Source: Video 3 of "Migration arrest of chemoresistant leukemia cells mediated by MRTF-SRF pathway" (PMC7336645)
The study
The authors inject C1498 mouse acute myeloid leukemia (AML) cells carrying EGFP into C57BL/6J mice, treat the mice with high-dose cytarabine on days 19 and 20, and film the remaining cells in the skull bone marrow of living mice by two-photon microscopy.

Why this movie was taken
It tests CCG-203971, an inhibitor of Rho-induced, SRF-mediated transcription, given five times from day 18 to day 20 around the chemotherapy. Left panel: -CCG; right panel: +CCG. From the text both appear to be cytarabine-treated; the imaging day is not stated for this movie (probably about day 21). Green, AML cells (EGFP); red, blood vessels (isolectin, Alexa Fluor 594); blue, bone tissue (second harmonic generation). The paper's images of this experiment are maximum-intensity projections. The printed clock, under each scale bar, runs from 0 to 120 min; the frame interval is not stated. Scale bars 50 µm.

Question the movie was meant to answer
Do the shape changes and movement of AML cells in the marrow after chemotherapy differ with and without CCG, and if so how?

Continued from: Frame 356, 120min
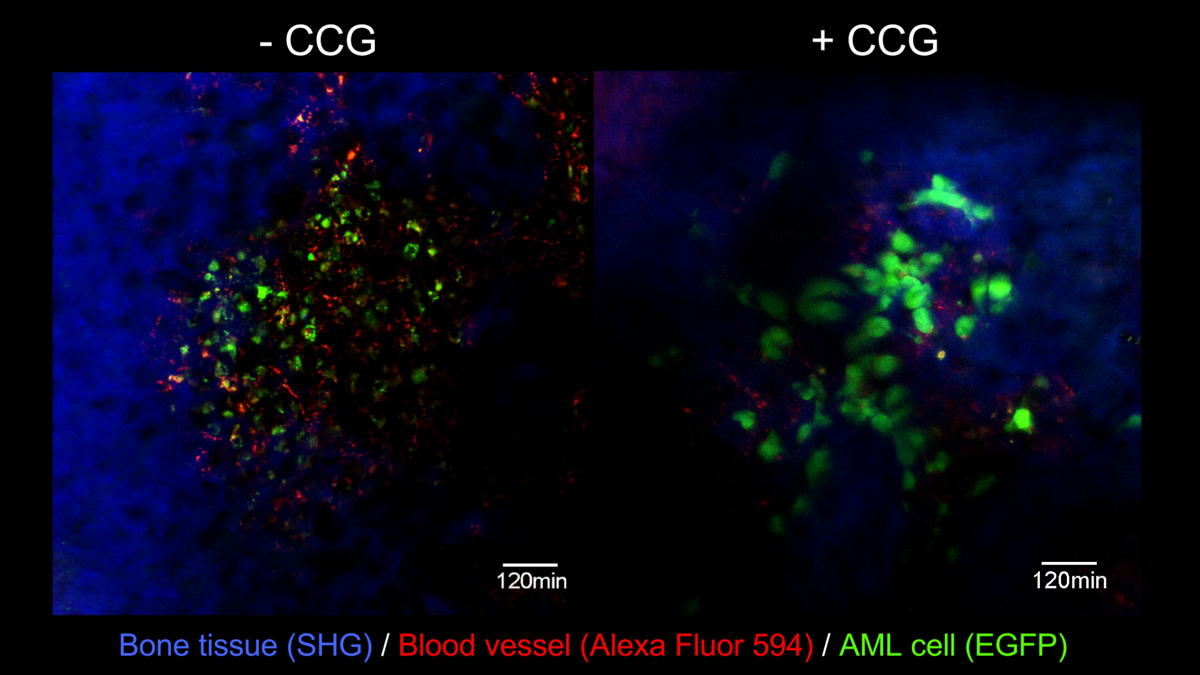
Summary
AML cells that outlast cytarabine lie among vessels in a bone-walled marrow pocket. In other cells, actin assembly and myosin contraction drive deformation within minutes, while Rho-MRTF-SRF transcription replenishes cytoskeletal proteins over hours. CCG-203971 targets that slower arm.

With CCG, many perivascular cells pushed out and withdrew lobes or processes throughout, for example at 3 to 9, 24 to 27 and 57 to 69 min. At 36 min a thin stalk tied one bulb to its cell. Most kept their places. Small bodies briefly bridged a vessel-rich gap around 75 and 90 min, and one lobe beside bone advanced about 16 µm from 114 to 120 min, through either protrusion or short crawling. Some branched outlines at 0 and 33 min had become rounder, lobed groups by 99 and 120 min, although a slight focus change could contribute.

Without CCG, most small EGFP-positive bodies stayed put. A tailed cell stayed anchored but bulged repeatedly, most strongly at 60 min and again at 102 min, then vanished between 114 and 117 min. Beside it, one or more bright bodies of about 6 to 7 µm shuttled within some 25 µm, until a last one disappeared and a similar body appeared about 28 µm away. A rounded neighbour lost most of its EGFP around 75 to 87 min.

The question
The movie answers partly. CCG-treated cells clearly still change shape (0, 33, 69 and 99 min), so the inhibitor does not abolish deformation. Untreated cells deform too (60 and 102 min), and neither field is clearly more active. Among bodies that could be followed for an hour or more, median net displacement was only about 3 µm without CCG and 4 µm with it; faster movers are under-counted. The quickest relocations, up to a possible 9 µm/min, were small bright bodies without CCG, while treated cells reached perhaps 2 to 3 µm/min. That hints at freer movement of a few untreated cells, but their identity is uncertain. In another mouse AML model, cells surviving chemotherapy already migrate less than cells at early disease (PMC6446728), so a low baseline would make inhibition hard to see. One field per condition, different cell sizes, possible debris and no field without cytarabine prevent a conclusion about suppression or enhancement.

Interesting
1. With CCG, diffuse isolectin signal around vessels falls to about a third between 0 and 69 min, leaving puncta; the untreated field is punctate from the start and fades far less. Circulating lectin may clear while endothelium or macrophages internalize the rest, so the fields may differ in time since injection. In the study's companion movie, a cytarabine field on day 28 also loses nearly half its isolectin signal, so fading need not reflect CCG. The change is clear, the cause uncertain, since bleaching could contribute. Test with a fixed injection time, a dextran tracer and endosomal markers.

2. Without CCG, many EGFP-positive bodies are small, some ring-like or overlapping isolectin signal, and several dim while neighbours stay bright. These may be phagocytes holding leukemia remnants and cells being lost; marrow macrophages clear dying AML cells in another model (PMC8884913). Moderate confidence; projection could create overlap. Test with macrophage-reporter hosts, annexin V and single optical planes.

3. The tailed cell bulges, retracts and finally rounds before vanishing. A failed attempt to advance against an anchored tail, then tail release and departure, could explain this, as could death. The sequence is clear, its outcome unknown. Test with faster, deeper stacks, a death dye and an actin reporter.

